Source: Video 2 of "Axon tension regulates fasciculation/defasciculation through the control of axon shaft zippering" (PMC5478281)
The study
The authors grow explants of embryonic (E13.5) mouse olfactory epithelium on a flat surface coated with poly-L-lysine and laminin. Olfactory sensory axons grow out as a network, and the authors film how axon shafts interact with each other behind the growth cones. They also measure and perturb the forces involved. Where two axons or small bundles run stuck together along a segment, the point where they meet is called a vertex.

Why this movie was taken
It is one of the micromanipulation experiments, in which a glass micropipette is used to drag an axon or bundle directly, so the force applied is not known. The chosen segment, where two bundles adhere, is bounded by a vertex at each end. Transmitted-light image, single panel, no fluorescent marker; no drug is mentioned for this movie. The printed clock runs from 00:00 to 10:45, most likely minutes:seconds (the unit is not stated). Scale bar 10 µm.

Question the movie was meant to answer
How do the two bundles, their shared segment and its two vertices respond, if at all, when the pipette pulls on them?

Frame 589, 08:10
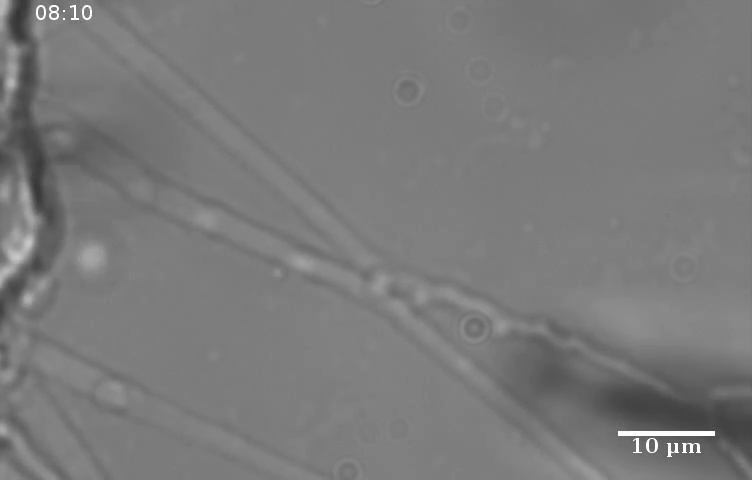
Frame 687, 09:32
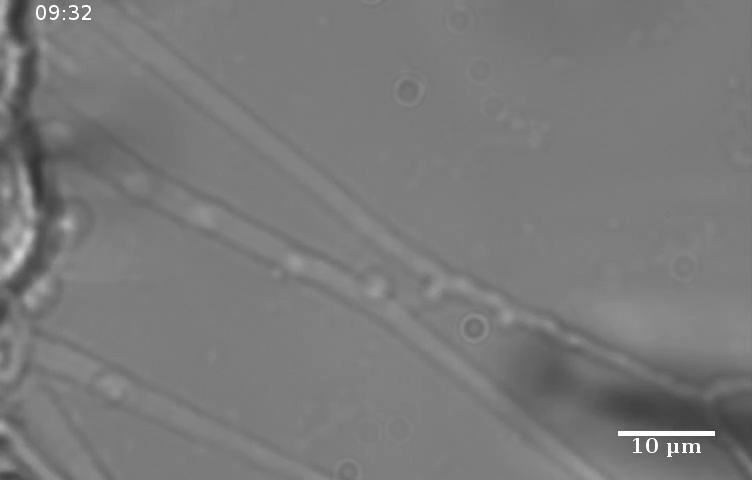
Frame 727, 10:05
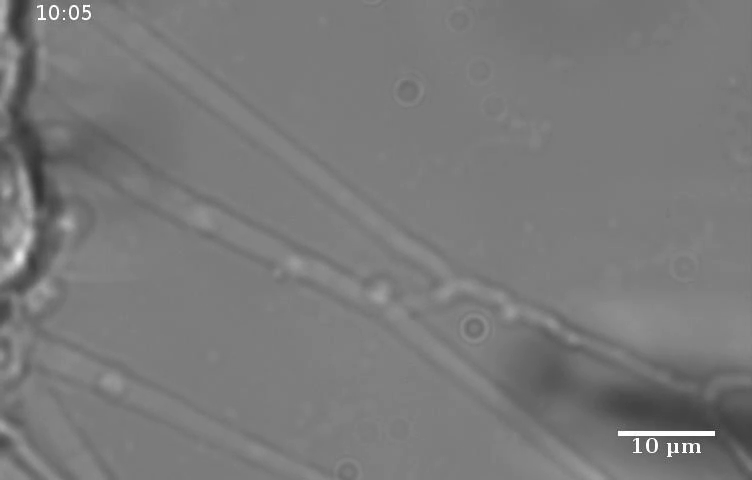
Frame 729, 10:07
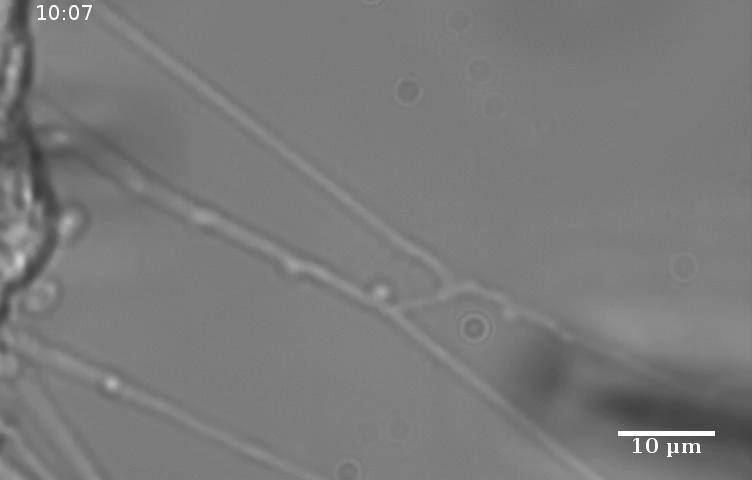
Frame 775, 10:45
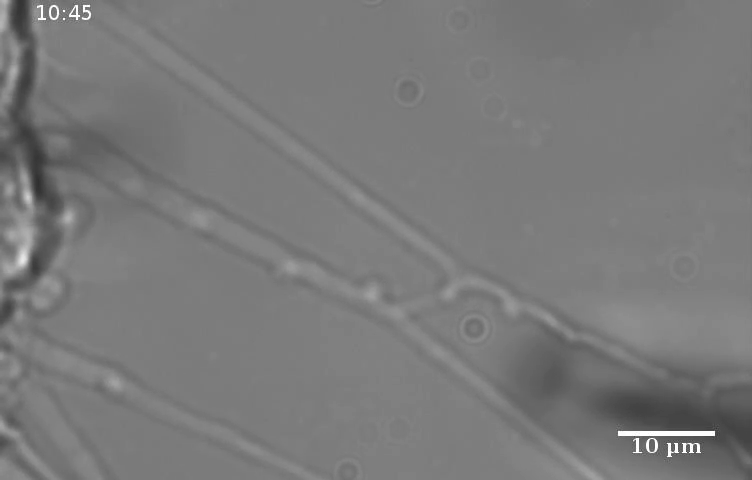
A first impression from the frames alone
The surviving strand is probably a shared axon running from the formerly held proximal arm into the formerly held distal arm. At 10:07 the strand is continuous, thinner than either shaft, merges smoothly with the wavy distal arm, and both shafts bend where it joins. That direction fits an axon leaving the swelling-bearing bundle and joining the other one distally. If so, the two pipettes held mostly different bundles but also both ends of one shared axon. It would also set a limit to parting that adhesion alone would not. A branch, or a membrane tether drawn out during peeling, fits the outline too.

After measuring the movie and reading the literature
Parted axon bundles stay joined by a strand
In the one film of two pulled nerve-fibre bundles that the paper says separated completely, a thin strand still joins them at the end, possibly a fibre belonging to both bundles, though the film cannot show what it is.

Did the two bundles come free when pulled apart? The paper says yes: Video 2 is its example of complete unzippering. In this single event the movie says not fully, at least to 10:45. A thin, nearly straight strand still joins them in 14 of 14 sampled frames from 671 to 775, 7-9 grey levels above its flanks where empty background never exceeds 0.9. Its sudden clarity at 10:07 is a refocus; the link is already one side of a small hole at about frame 533.

The strand lengthens from about 2.8 to 5.9 um, while about 1.6 um of wavy arm beyond its upper end is lost, as if partly peeling out of that arm. The lower shaft is bent 11-13 degrees towards it in 10 of 10 frames. If the junction is free, this implies a tension about 0.3 of that in the lower-right arm. That the strand causes the bend is untested.

What is it? The decisive tests (cutting, microtubule staining, sparse labelling) cannot be made on this film. A shared axon should make the arms containing it heavier before parting. On the right this holds in all eight frames sampled (1 to 509), but the difference shrinks with focus to 18 against 15. On the left it holds at frames 469 and 509 but not reliably at frames 1-7. I first found that strand plus lower-right arm roughly equals lower-left arm. That sum does not count as evidence: contrast is clearly sub-additive at a known vertex in Video 3 and in the shared segment here. Also against a clean answer, the wavy arm is late no heavier than the upper-left shaft at 729-731, and in the X stage the arms run almost straight across, as two crossing bundles would. A pure crossing, however, would put both bundles into the strand, and it is the weakest element.

I give a shared axon or branch 50%, a lateral protrusion 20%, a tether 17%, an entangled crossing 10%. The first reader's strand is confirmed; its identity cannot be told.

A short strut and closed hole also occurs in 1 of 3 other movies, Video 3, whose vertex would not recede and which the authors explain by entanglement. Fig 4E-G shows entangled vertices and pulling protrusions, so the ingredients are known. What is new is narrow: the movie cited in Fig 13E for clean detachment, and against any T1-like reconnection in axon networks, ends with a cross-link. No other report was found.

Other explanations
(a) Lateral protrusion bridging two shafts (paper Fig 4G), about 20%: common here, thin, can pull; leaves arm asymmetry unexplained, and the strand is fairly strong (about 60% of a thin shaft's contrast). (b) Membrane tether or adhesive remnant, about 17%: forms and lengthens as bundles peel; contrast does not fall with length (7.9 at 687, 8.1 at 775), but focus changed, so this is weak. (c) Thick and thin bundles that cross or are entangled, the strand being their remaining link, about 10% (raised): fits the early right asymmetry, the near-straight X at 469-509 and the paper's own entangled vertices; a pure crossing needs the strand to contain both bundles, but it is the weakest element, and needs a Z-shaped tense bundle. (d) Focus, compression or splice artefact, about 1%: seen on both sides of the refocus. Remaining 2% other.

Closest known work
PMC5478281 (source, opened) is nearest: same movie; entangled vertices and pulling protrusions already described; differs in calling this case complete. What is left as new is only that a strand remains in this one example. PMC8843091 (opened, keyword passages): a labelled neurite unzips from one neighbourhood and zippers onto another in C. elegans; in vivo, unpulled. PMC4699001 (opened): abstract by the same group on zippering speed and tension; no remaining link. Eight searches of titles and abstracts found nothing closer.

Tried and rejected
Counting axons by adding contrast: rejected after calibration on Video 3 and failure in the shared segment. Left-arm asymmetry at frames 1-7: rejected as evidence, since it depends on which half of the lower-left arm is taken. Apparent width: diffraction-limited, no use. Swelling and lower junction as material marks: tracks hop before about frame 671. First high-gain views saturated; a profile position at frame 775 was contaminated by neighbouring shafts. The tension ratio is rough because the lower-left arm itself curves by 4-5 deg.

